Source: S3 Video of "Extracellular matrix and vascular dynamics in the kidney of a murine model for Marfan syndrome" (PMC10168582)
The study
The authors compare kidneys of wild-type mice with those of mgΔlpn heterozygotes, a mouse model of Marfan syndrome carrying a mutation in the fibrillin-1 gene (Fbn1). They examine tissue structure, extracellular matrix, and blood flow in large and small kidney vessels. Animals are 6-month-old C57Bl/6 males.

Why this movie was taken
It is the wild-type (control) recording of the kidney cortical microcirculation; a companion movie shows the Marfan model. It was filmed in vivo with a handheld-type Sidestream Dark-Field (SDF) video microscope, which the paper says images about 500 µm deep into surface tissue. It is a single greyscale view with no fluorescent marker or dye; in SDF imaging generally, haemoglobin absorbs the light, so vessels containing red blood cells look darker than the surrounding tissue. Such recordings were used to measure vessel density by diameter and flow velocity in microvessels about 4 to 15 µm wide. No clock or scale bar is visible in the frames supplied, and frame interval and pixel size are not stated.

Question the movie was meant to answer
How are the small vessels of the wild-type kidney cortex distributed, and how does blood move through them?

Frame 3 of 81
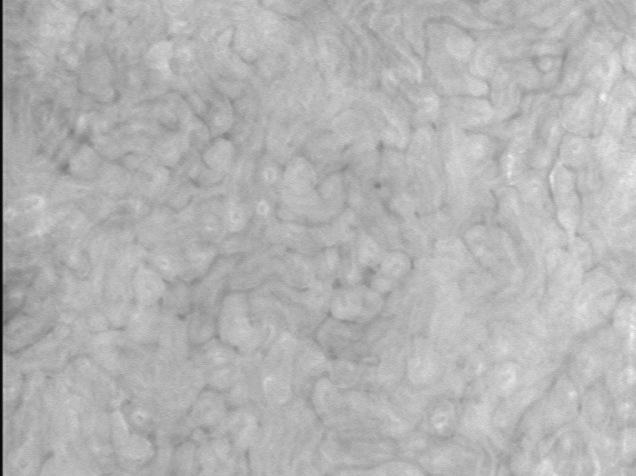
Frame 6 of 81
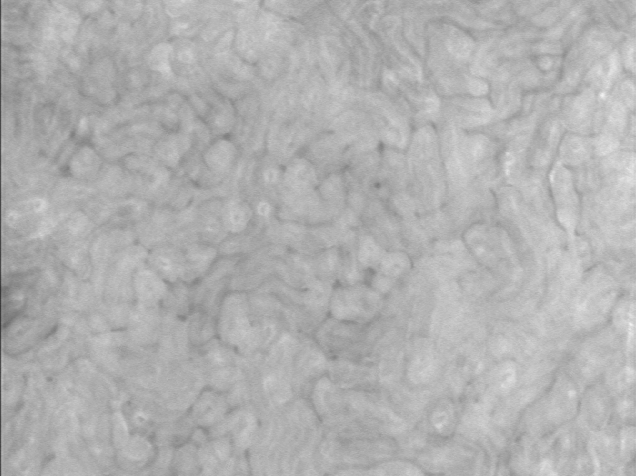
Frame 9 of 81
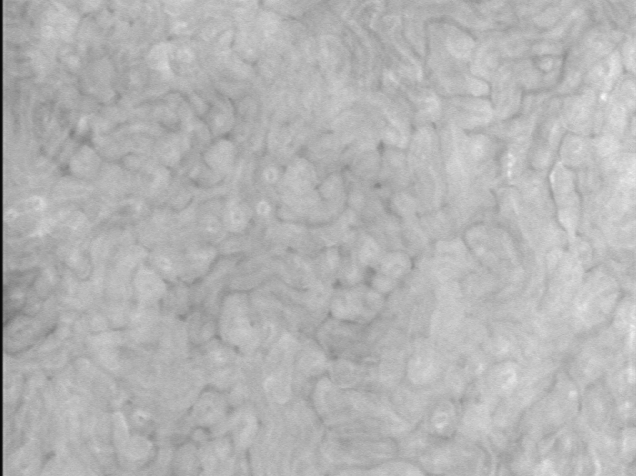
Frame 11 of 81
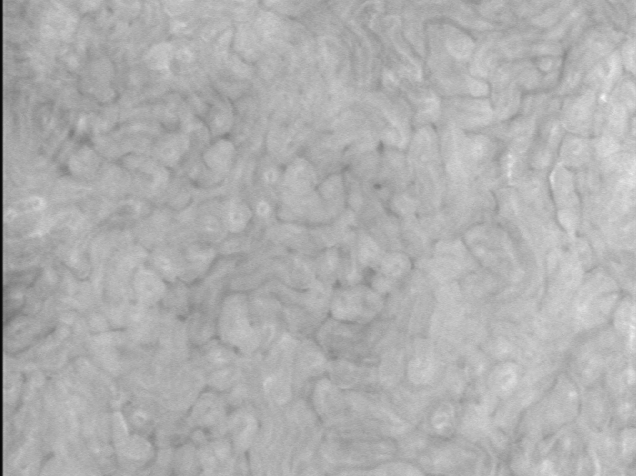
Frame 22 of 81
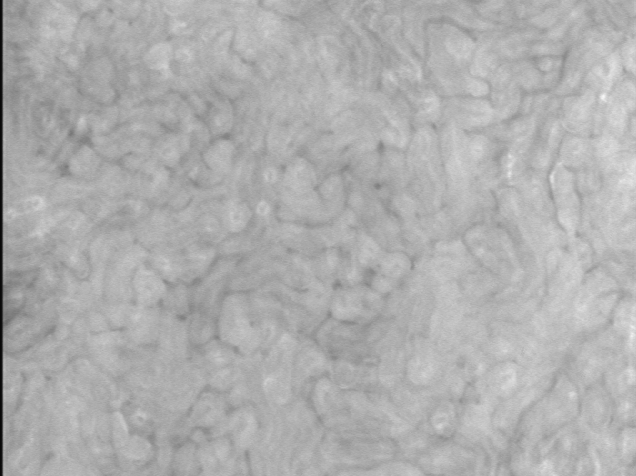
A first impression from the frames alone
One peritubular branch carries gaps several times faster at one time than at another, in a constant direction. Seen (frame-by-frame notes): pale stretches run toward the cluster around frames 2-5, 18-21, 25-30 and 73-77. They advance less than one capillary width per frame in 25-30 and about three to four in 73-77. The vessel does not visibly change width. The edge kymograph adds a rough internal clock: sideways displacements recur every 8 to 10 frames both near the slow passage and near the fast one, so a several-fold change in frame interval is an unlikely explanation. Inference: the pressure difference along this branch may vary as neighbouring paths fill, or a white cell may briefly hold up the column. In capillary networks generally, red cells and plasma divide unevenly at branch points.

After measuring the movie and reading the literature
Two neighbouring kidney capillaries mistaken for one
Pale gaps between red cells move at very different speeds beside this kidney tubule, but the slow one and the fast ones lie mostly in two overlapping capillaries that differ in speed at the same moment, so the movie does not show one vessel changing speed several-fold.

Pale stretches in a dark-field capillary are plasma, or white cells, between trains of red cells, and following them gives flow speed. The first reader saw gaps running from an oval tubule to a cluster of small tubules, slowly at frames 25-30 and several times faster at 73-77, and concluded that one branch changes speed.

The limits of my answer come first. It rests on one site in one movie. When speeds are fitted automatically in the same windows, the contrast between channels is only about two-fold (14 against 6, 15 against 7, 20 against 9 pixels per frame), and three of four upper-channel fits do not beat shuffled frames, although artificial gaps added to the movie were recovered in 38 of 40 trials. The lower channel's own estimate falls from 9 to 3, so some change within it remains possible.

The gaps are real: they stand out from a control line (SD 1.78 against 0.88). Timing is not to blame. No copied frames fall in 9-31 or 61-81, and S4 Fig shows this field with a 33 ms interval.

That they share one vessel is not supported. The averaged image shows two dark channels upstream of a junction at (462,233), with a clear crest between them at two of five positions tested. The slow gap is outside the upper channel in 6 of 6 frames; fast gaps are inside it in 7 of 10. The exceptions matter: passage 73-77 is in the upper lane in only 1 of 3 frames. Beyond the junction, the slow gap is not seen in the cluster branch and probably follows the oval's wall, but that is one event with a 15-pixel jump.

The strongest test is simultaneity. In 3 of 4 fast passages a slower train is seen in the lower channel at nearly the same time: by hand 11 against 5.3, 17.0 against 4.2, 19.4 against 4.7 pixels per frame. The fourth could not be measured.

So two neighbouring capillaries differ two- to four-fold at once, and mixing them produces most of the reported change. Whether they join or only overlap in depth, and why they differ, is untested. One vessel in the Marfan movie gave 7.1-9.7 for four well-fitted gaps, with a poorly fitted fifth at 4.4 +/- 2.1.

The paper reports only mean velocity by diameter and vessel outlines. Variation between and within small vessels is already measured in rat retina. What remains is a caution that capillaries hugging tubules overlap in such recordings.

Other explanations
1. One branch changing speed several-fold through neighbouring pressure changes or a white cell (first reader): against, both speeds coexist in 3 of 4 fast passages and C is outside the upper lane in 6 of 6 frames. For, E is mixed and the lower channel's automated estimate varies 3 to 9. About 10%; pressure or white-cell cause untested.
2. A true divergent junction with a fast and a slow daughter: compatible with two destinations; the crest at s=22-26 favours separate vessels upstream. About 20% as the exact anatomy, inside the best explanation.
3. Clock or copied-frame artefact: excluded for 9-31 and 61-81.
4. Noise or stabilisation residue: unlikely for the gaps (control line; injected gaps recovered).
5. Ordinary variation within each vessel: 1.8-fold by hand in the upper channel, up to 3-fold by automated fit in the lower, 1.4-fold among four gaps in S4; cause untested.

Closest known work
Nearest: PMC10622421 (opened, passages): rat retina, kymograph speeds of labelled cells differ widely between vessels and vary over time in almost all segments. Same: both kinds of variation. Differs: retina, 30 s recordings. Nothing biological is left as new here, only the caution about overlapping capillaries.
PMC6750893 (opened, passages): mouse brain, unequal and fluctuating velocities at capillary bifurcations; mainly simulation and two-photon.
PMC4056525 (opened, passages): SDF of rat renal cortex, velocity from moving artefacts attributed to white cells, averaged over 5-10 vessels.
PMC12128961 (opened, passages): mouse peritubular capillaries, tracked labelled red cells; cisplatin injury.

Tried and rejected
Global then local rigid registration did not remove the contrast. A single broad line over both channels reproduces the apparent fast/slow branch. Frame-pair cross-correlation was too noisy (shuffled 95% level 0.71). Sliding shear fits were unstable wherever the score was near the null. Path jitter of 1.2 px, 40 draws: upper-channel interquartile ranges 1 px/frame or less for A, B and E, so hand drawing is not the source of the difference; the same call lowered the contrast from up to 4-fold to about 2.2-fold. Micrometre conversion was not attempted, as no pixel size is stated.

